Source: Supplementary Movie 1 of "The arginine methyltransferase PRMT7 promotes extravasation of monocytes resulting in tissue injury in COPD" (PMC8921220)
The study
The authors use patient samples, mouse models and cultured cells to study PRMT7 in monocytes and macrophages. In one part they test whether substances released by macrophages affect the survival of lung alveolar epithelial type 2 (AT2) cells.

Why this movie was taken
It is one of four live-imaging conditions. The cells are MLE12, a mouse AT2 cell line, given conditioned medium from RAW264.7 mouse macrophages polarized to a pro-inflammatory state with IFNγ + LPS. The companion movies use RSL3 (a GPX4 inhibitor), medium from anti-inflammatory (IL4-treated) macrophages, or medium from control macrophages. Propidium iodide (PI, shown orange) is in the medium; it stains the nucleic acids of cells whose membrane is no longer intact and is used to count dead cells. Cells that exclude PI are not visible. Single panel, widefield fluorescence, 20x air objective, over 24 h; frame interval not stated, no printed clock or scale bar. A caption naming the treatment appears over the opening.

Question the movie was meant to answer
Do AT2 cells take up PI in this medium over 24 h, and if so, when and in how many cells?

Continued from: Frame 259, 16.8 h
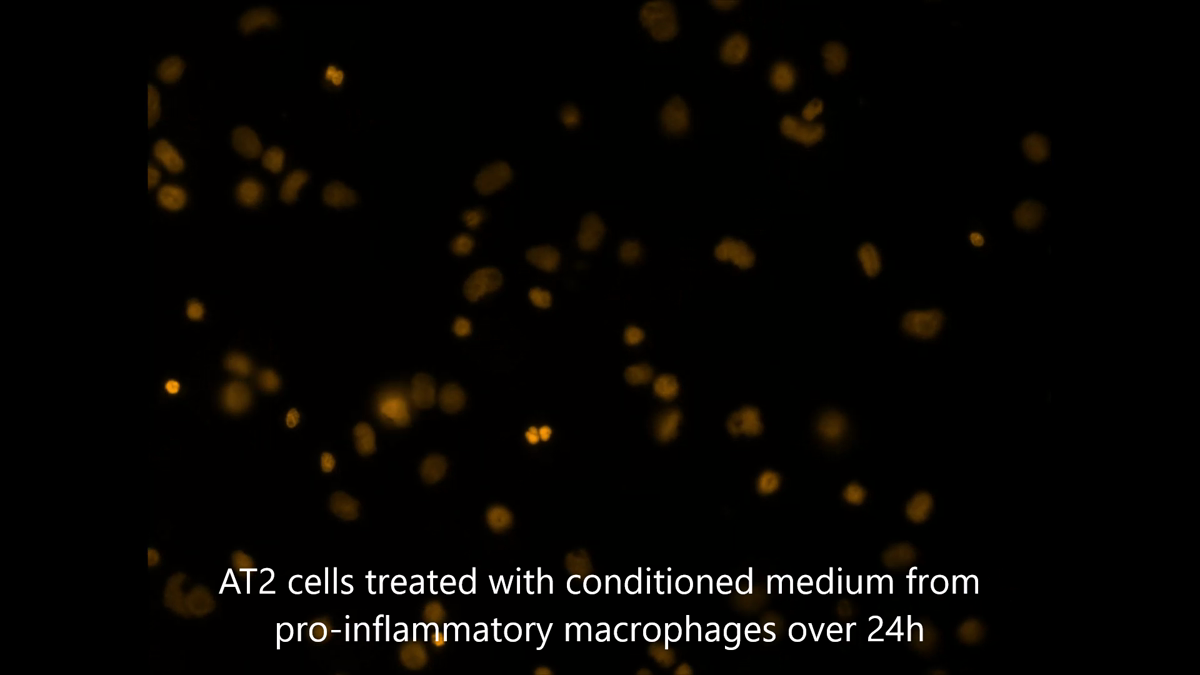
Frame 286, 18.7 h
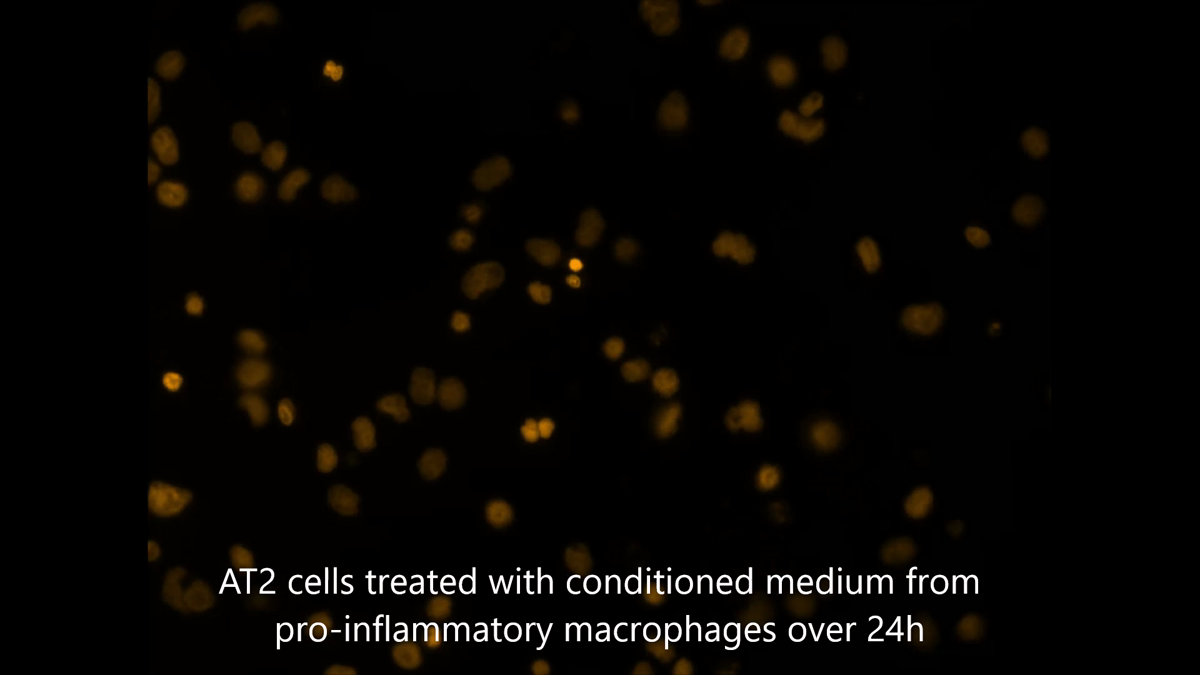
The AT2 cells now lose membrane integrity only rarely: two bodies newly stain strongly with PI in 1.9 h. One small, intense nucleus appears by 17.4 h, and its immediate neighbour follows by 17.8 h; both held a faint signal beforehand, again a leak before rupture. The stagger suggests separate membranes, so they are probably adjacent cells. A few faint, ragged bodies also appear elsewhere, perhaps leaking cells or drifting debris.

The low rate again fits few susceptible cells remaining or weakening toxic factors, while unseen survivors still leave the killed fraction unknown.

Dead nuclei continue to remodel after rupture: several compact or lobed ones enlarge and dim while staying sharp, consistent with nuclear swelling. A clump of three corpses turns as a unit, probably held together and only loosely anchored. The bright nucleus overlying an older corpse leaves by 17.0 h, and the same large, folded body drifts on and settles at the field's edge, as a fully detached corpse would.

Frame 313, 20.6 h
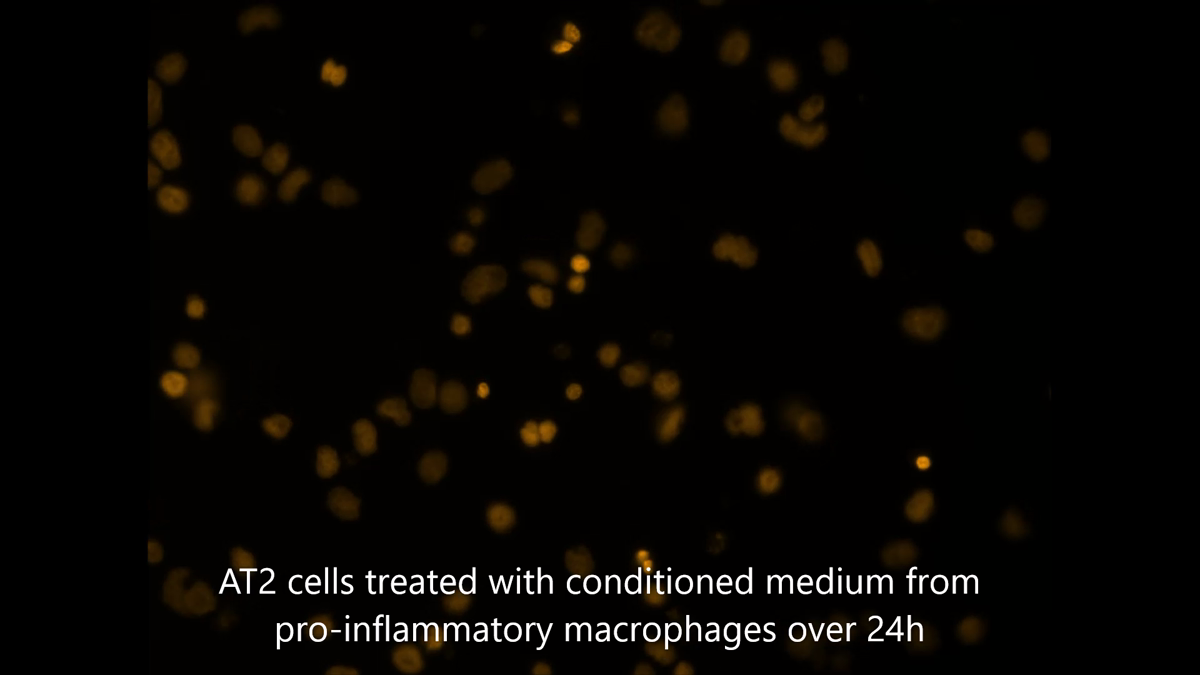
The AT2 cells keep dying at a low rate: about five sites newly stain with PI in 1.9 h, slightly more than in the previous interval but far below the earlier peak. One compact nucleus is intense by 19.0 h and a smaller one by 19.3 h. Two touching bodies go from faint at 19.3 h to strong by 19.6 h, and a small nucleus and a pair of small bodies follow by 20.0 h. Small size alone might suggest condensed or fragmented nuclei, but by 20.6 h the touching bodies are two whole, mottled ovals. That favours two adjoining nuclei, perhaps in sister cells or one binucleate cell, over fragments of one apoptotic nucleus. PI cannot identify the death pathway.

Older nuclei, including the intense one from 17.4 h, enlarge and dim in place, consistent with continued swelling after rupture. The three-corpse clump loosens as it drifts, and one member settles beside an edge nucleus by 20.3 h, so their attachment was weak. The large folded body leaves by 19.3 h, further support for its being a mobile corpse.

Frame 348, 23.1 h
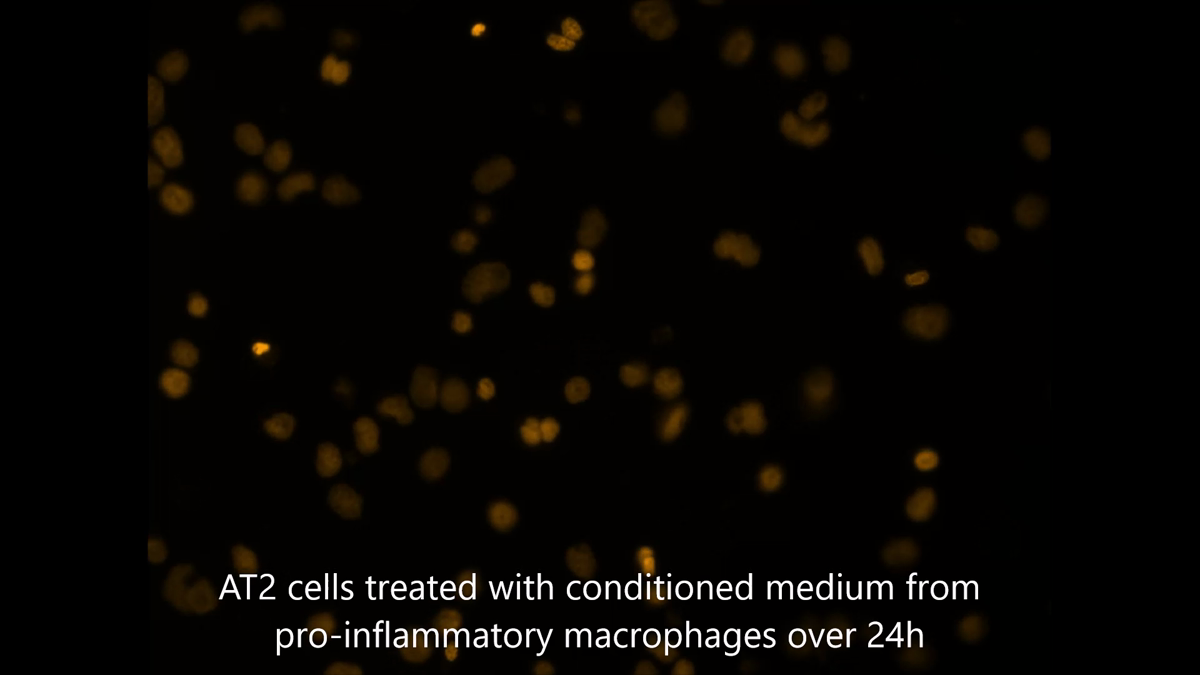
The AT2 cells are still losing membrane integrity at a trickle, with about three new strongly PI-stained sites in 2.5 h, roughly balanced by detachment of dead cells. One compact nucleus goes from a trace at 21.0 h to intense by 21.2 h, and a narrow, elongated body appears by 21.4 h. A three-lobed nucleus stays faint from about 21.0 to 21.9 h, then stains strongly by 22.2 h, so slow leak again precedes rupture. Its lobes suggest prior chromatin condensation or fragmentation, fitting late apoptosis with secondary lysis without proving it.

The small intense nuclei from 19.0–20.0 h enlarge and dim in place, as expected after rupture. Several older corpses disappear, including one that first moves beside another nucleus, so the visible count stays almost level even as cumulative death rises.

Over the movie so far, PI uptake begins just before 3 h, is fastest from about 6 to 8 h, has a second burst near 11 h and tails off after about 12 h. In control-macrophage medium, stained cells stay at one until about 8 h and reach only about 40 by now, against about 80 here. Factors specific to the activated medium therefore probably cause the early wave, while some late death is background.

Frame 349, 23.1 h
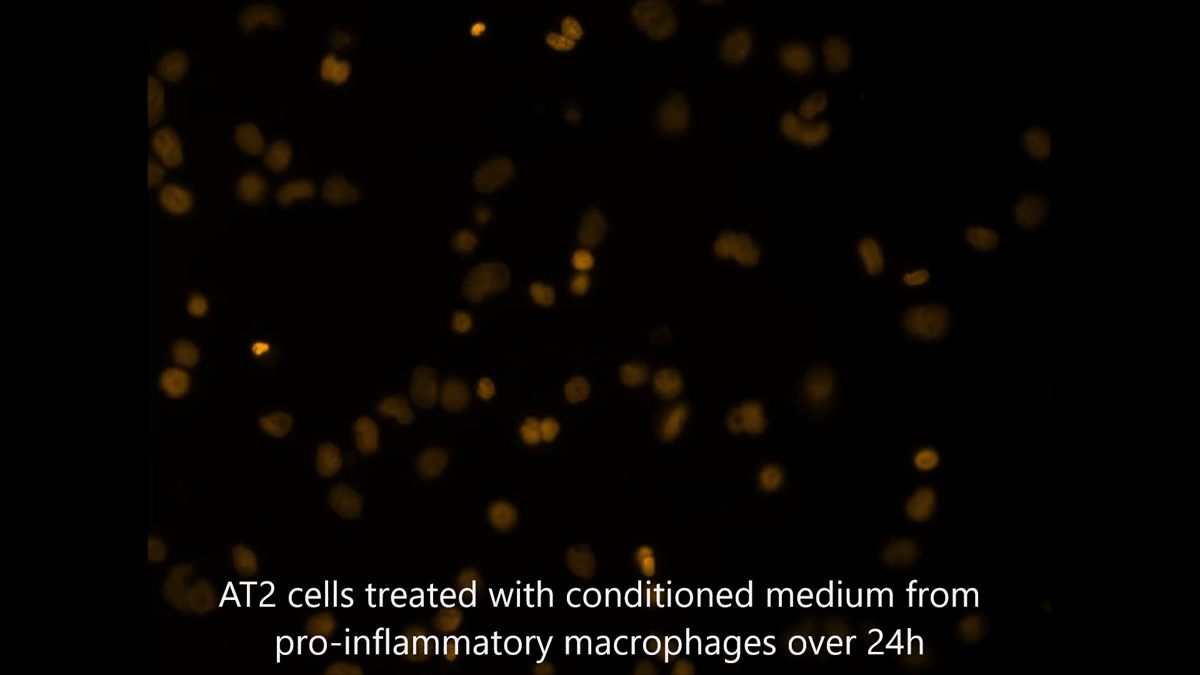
The AT2 cells show no new membrane failure in this last, very short step: no nucleus newly takes up PI and none clearly disappears, so the late death rate cannot be judged from it. A few corpses shift slightly while their neighbours stay fixed, consistent with uneven residual adhesion among dead cells.

The three-lobed nucleus that stained by 22.2 h is still compact and intense, whereas most older nuclei are broad and dim. That is no exception: earlier nuclei in this culture usually stayed compact for about two hours after rupture before swelling, so this one is simply still young.

Many dead cells remain in place, but because corpses have left and survivors exclude PI, the visible count gives neither total deaths nor the fraction killed.

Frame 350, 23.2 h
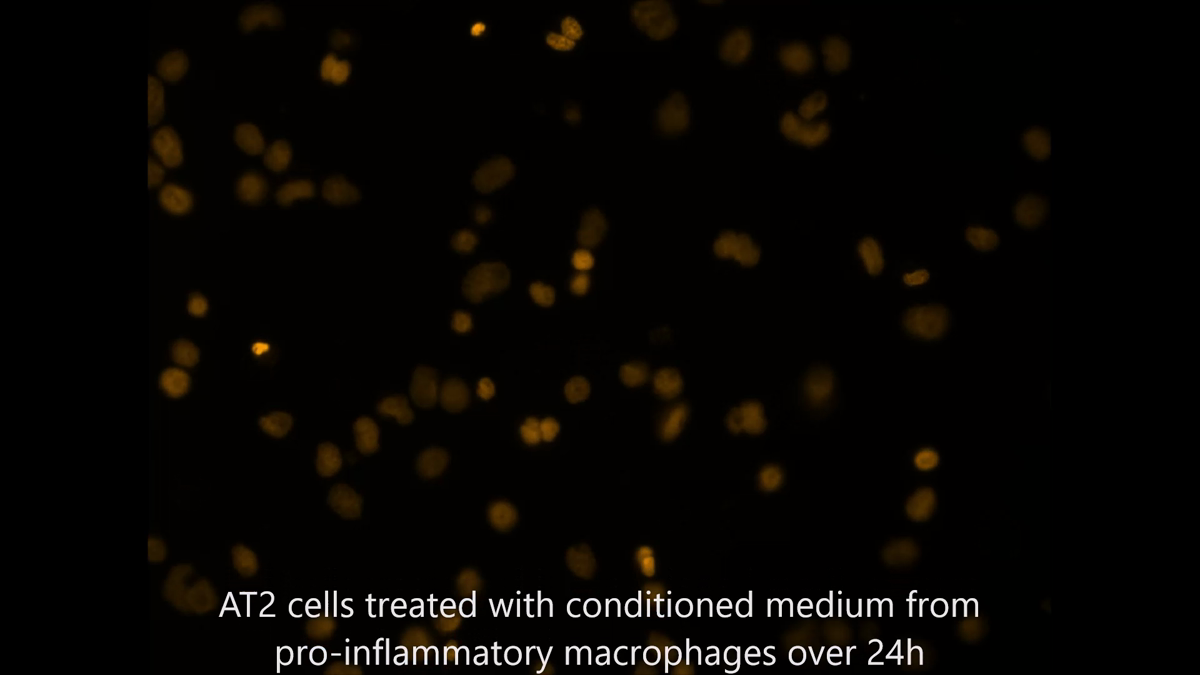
The AT2 cells show no new PI uptake, and no dead cell visibly swells, fades or detaches, but this step carries no new information. Every stained nucleus keeps its place, shape and brightness, including blurred corpses that are probably loosely held, because the movie shows each image three times in succession and this is a repeat; only the caption moves. The stillness is therefore not a pause in death or drift. Nuclei uncovered by the caption were already stained and are not new deaths.

The state of the culture is that of the previous note: many AT2 cells have lost membrane integrity, mostly during the earlier surge, while any survivors remain invisible. Events can be timed only to the interval between successive images, about 0.2 h.

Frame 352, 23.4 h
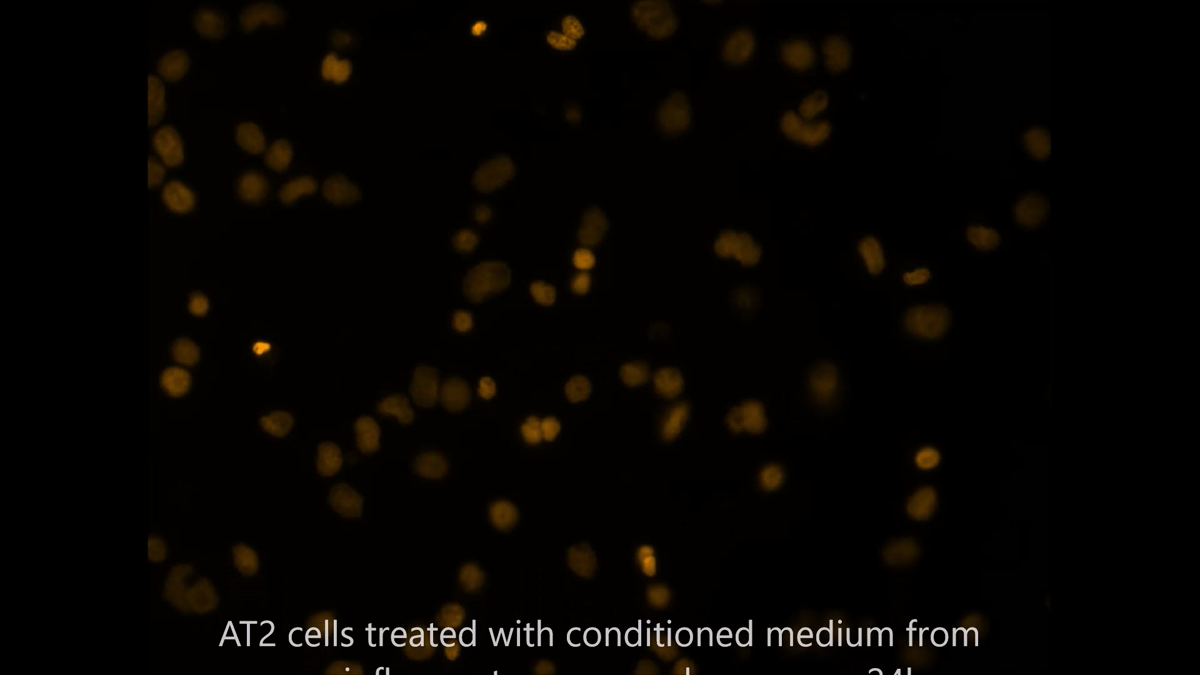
The dead-cell population changes slightly again, but no AT2 cell clearly ruptures. Two PI-stained bodies appear together by 23.4 h: a broad, dim nucleus near a field edge, beside an older corpse, and a very faint, blurred one in mid-field. The first shows full nuclear size and low signal at once, like a long-dead cell, whereas most fresh ruptures here began compact and bright. It is therefore probably a corpse that drifted in. The faint one could be a floating corpse out of focus or a cell starting to leak, and only later brightening would separate these.

An already blurred corpse shifts sideways and another nucleus turns slightly, while most hold position, consistent with uneven residual adhesion. The three-lobed nucleus stays intense and compact, still within the roughly two-hour delay that usually precedes swelling here.

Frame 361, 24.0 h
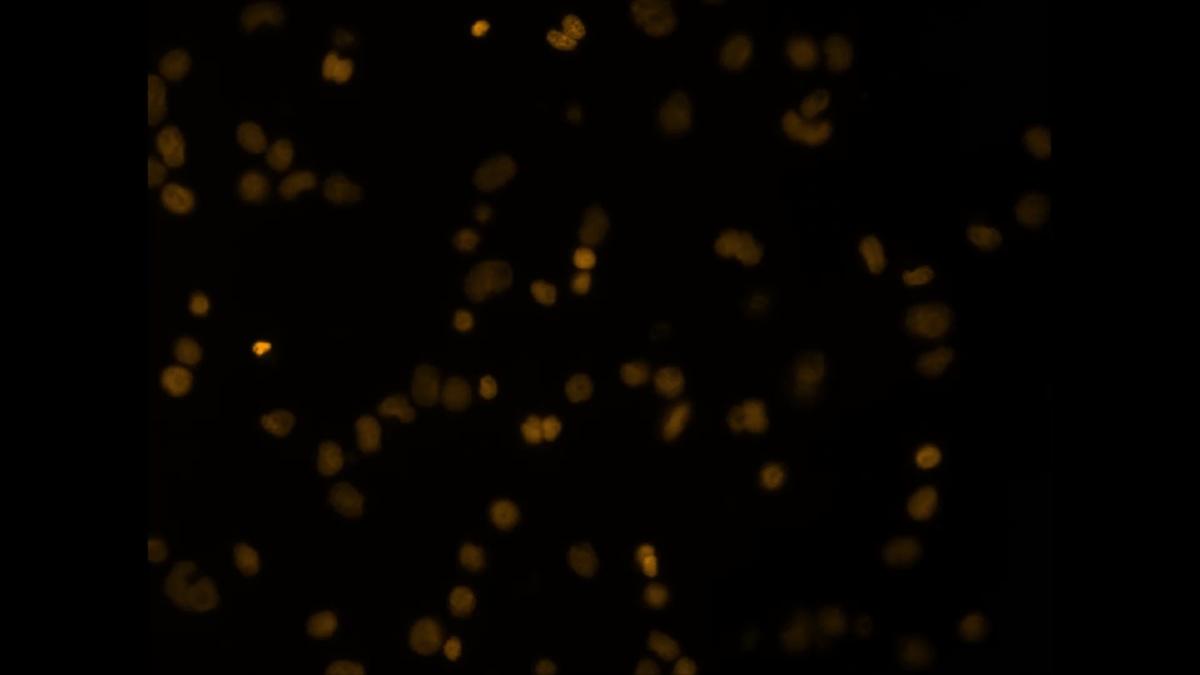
The AT2 cells show no clear new membrane failure as the movie reaches 24 h, and the dead cells account for nearly all the change. Two stained corpses, one near the field's edge and one among older nuclei, are gone by 23.6 h, so they have probably detached. A broad, dim nucleus appears by 24.0 h below another corpse. It lacks the compact, bright stage of most fresh ruptures here, so it probably drifted in already dead.

The very faint mid-field body shifts without brightening, which favours a floating corpse over a newly leaking cell. The blurred corpse nearby also moves and changes outline, as a loosely held cell would. One compact, intense nucleus broadens and dims slightly, consistent with swelling after rupture, while the three-lobed nucleus is still compact not quite two hours after its own rupture, within the usual delay. Nuclei uncovered by the departing caption are not new deaths.

The culture therefore ends with little ongoing lysis and about 80 visible dead cells, roughly twice the number in the control-medium field at the same time. Survivors, and so the fraction killed, remain unmeasured.

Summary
AT2 cells make surfactant and renew the gas-exchanging epithelium. Here MLE12 cells stand in for them, exposed only to what activated macrophages secreted. PI enters when the plasma membrane fails, a late step shared by several death pathways.

One cell was already dead at 0 h. New PI uptake began at about 2.7–2.9 h and accelerated after 4.3 h: 27 stained nuclei by 7.0 h, about 50 by 8.9 h and about 70 by 11.6 h. The visible count rose fastest from about 6.3 to 8 h (some 16 per hour), slowed to about 6 per hour, had a second burst near 11 h, then gained little after about 12 h, with a few deaths per hour or fewer. Onset was scattered, with no spreading front. The lag fits damage or signalling building to a threshold; the decline could reflect fewer susceptible cells, adaptation or spent factors.

After rupture, nuclei enlarged and dimmed, and some corpses detached. No clear new rupture appeared after about 22.2 h. Times are approximate: if the file's 121 images span 24 h evenly, true times are later by about 1.4 h at the start, shrinking to none at the end.

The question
Yes: many AT2 cells take up PI in this medium, from about 3 h, mostly between 5 and 12 h. The 0.0 h frame shows one clearly stained cell, 8.9 h about 50, and 24.0 h roughly 80. The 15.3 and 23.1 h frames show the slow late phase.

The companions show that this is more than background. At 7.0 h, with 27 stained here, control-macrophage medium shows one, IL4 medium about five and RSL3 more than 50. At the end both other media reach only about 40 to 50, mostly late, while RSL3 exceeds 100 by about 12 h and then levels off. The early wave is therefore probably due to what activated macrophages released, though leftover IFNγ or LPS is not excluded and each condition is one field. Visible counts only approximate deaths, because corpses drift in and out, and unseen survivors leave the fraction killed unknown. The pathway needs inhibitors.

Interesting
Of 80 onsets followed away from the caption, about half show no signal in the preceding image, while about two in five are faint for longer than 0.2 h and some for over an hour. Membrane failure may range from slow leak to abrupt rupture; in ferroptotic cells ESCRT-III repair delays death (PMC8167089). I am fairly sure of the pattern, not the cause. Faster imaging with calcium and ESCRT-III reporters would test it.

Nuclei stay compact for about two hours after rupture, then swell: five hours on, the typical nucleus covers about 2.5 times its first area, with total PI signal up by half. Chromatin therefore seems to loosen without loss of nucleic acid. I am confident of the expansion, less of any prior condensation. The touching pairs from 15.3 and 19.3 h end as whole, nucleus-like bodies, favouring binucleate or sister cells over apoptotic fragments. A live histone marker with caspase and lipid-peroxidation reporters would test the pathway.

Near neighbours do not clearly rupture together more often than chance in this medium (4 close, near-simultaneous pairs, 1.9 expected), whereas in RSL3 they do (20, 6.1 expected), as expected if ferroptosis spreads between cells (PMC11639682). So these cells may die by a different or less contagious route, or too sparsely to spread it. I am fairly sure of the contrast, not its meaning. Ferrostatin-1 in this medium, with density-matched fields, would test it.

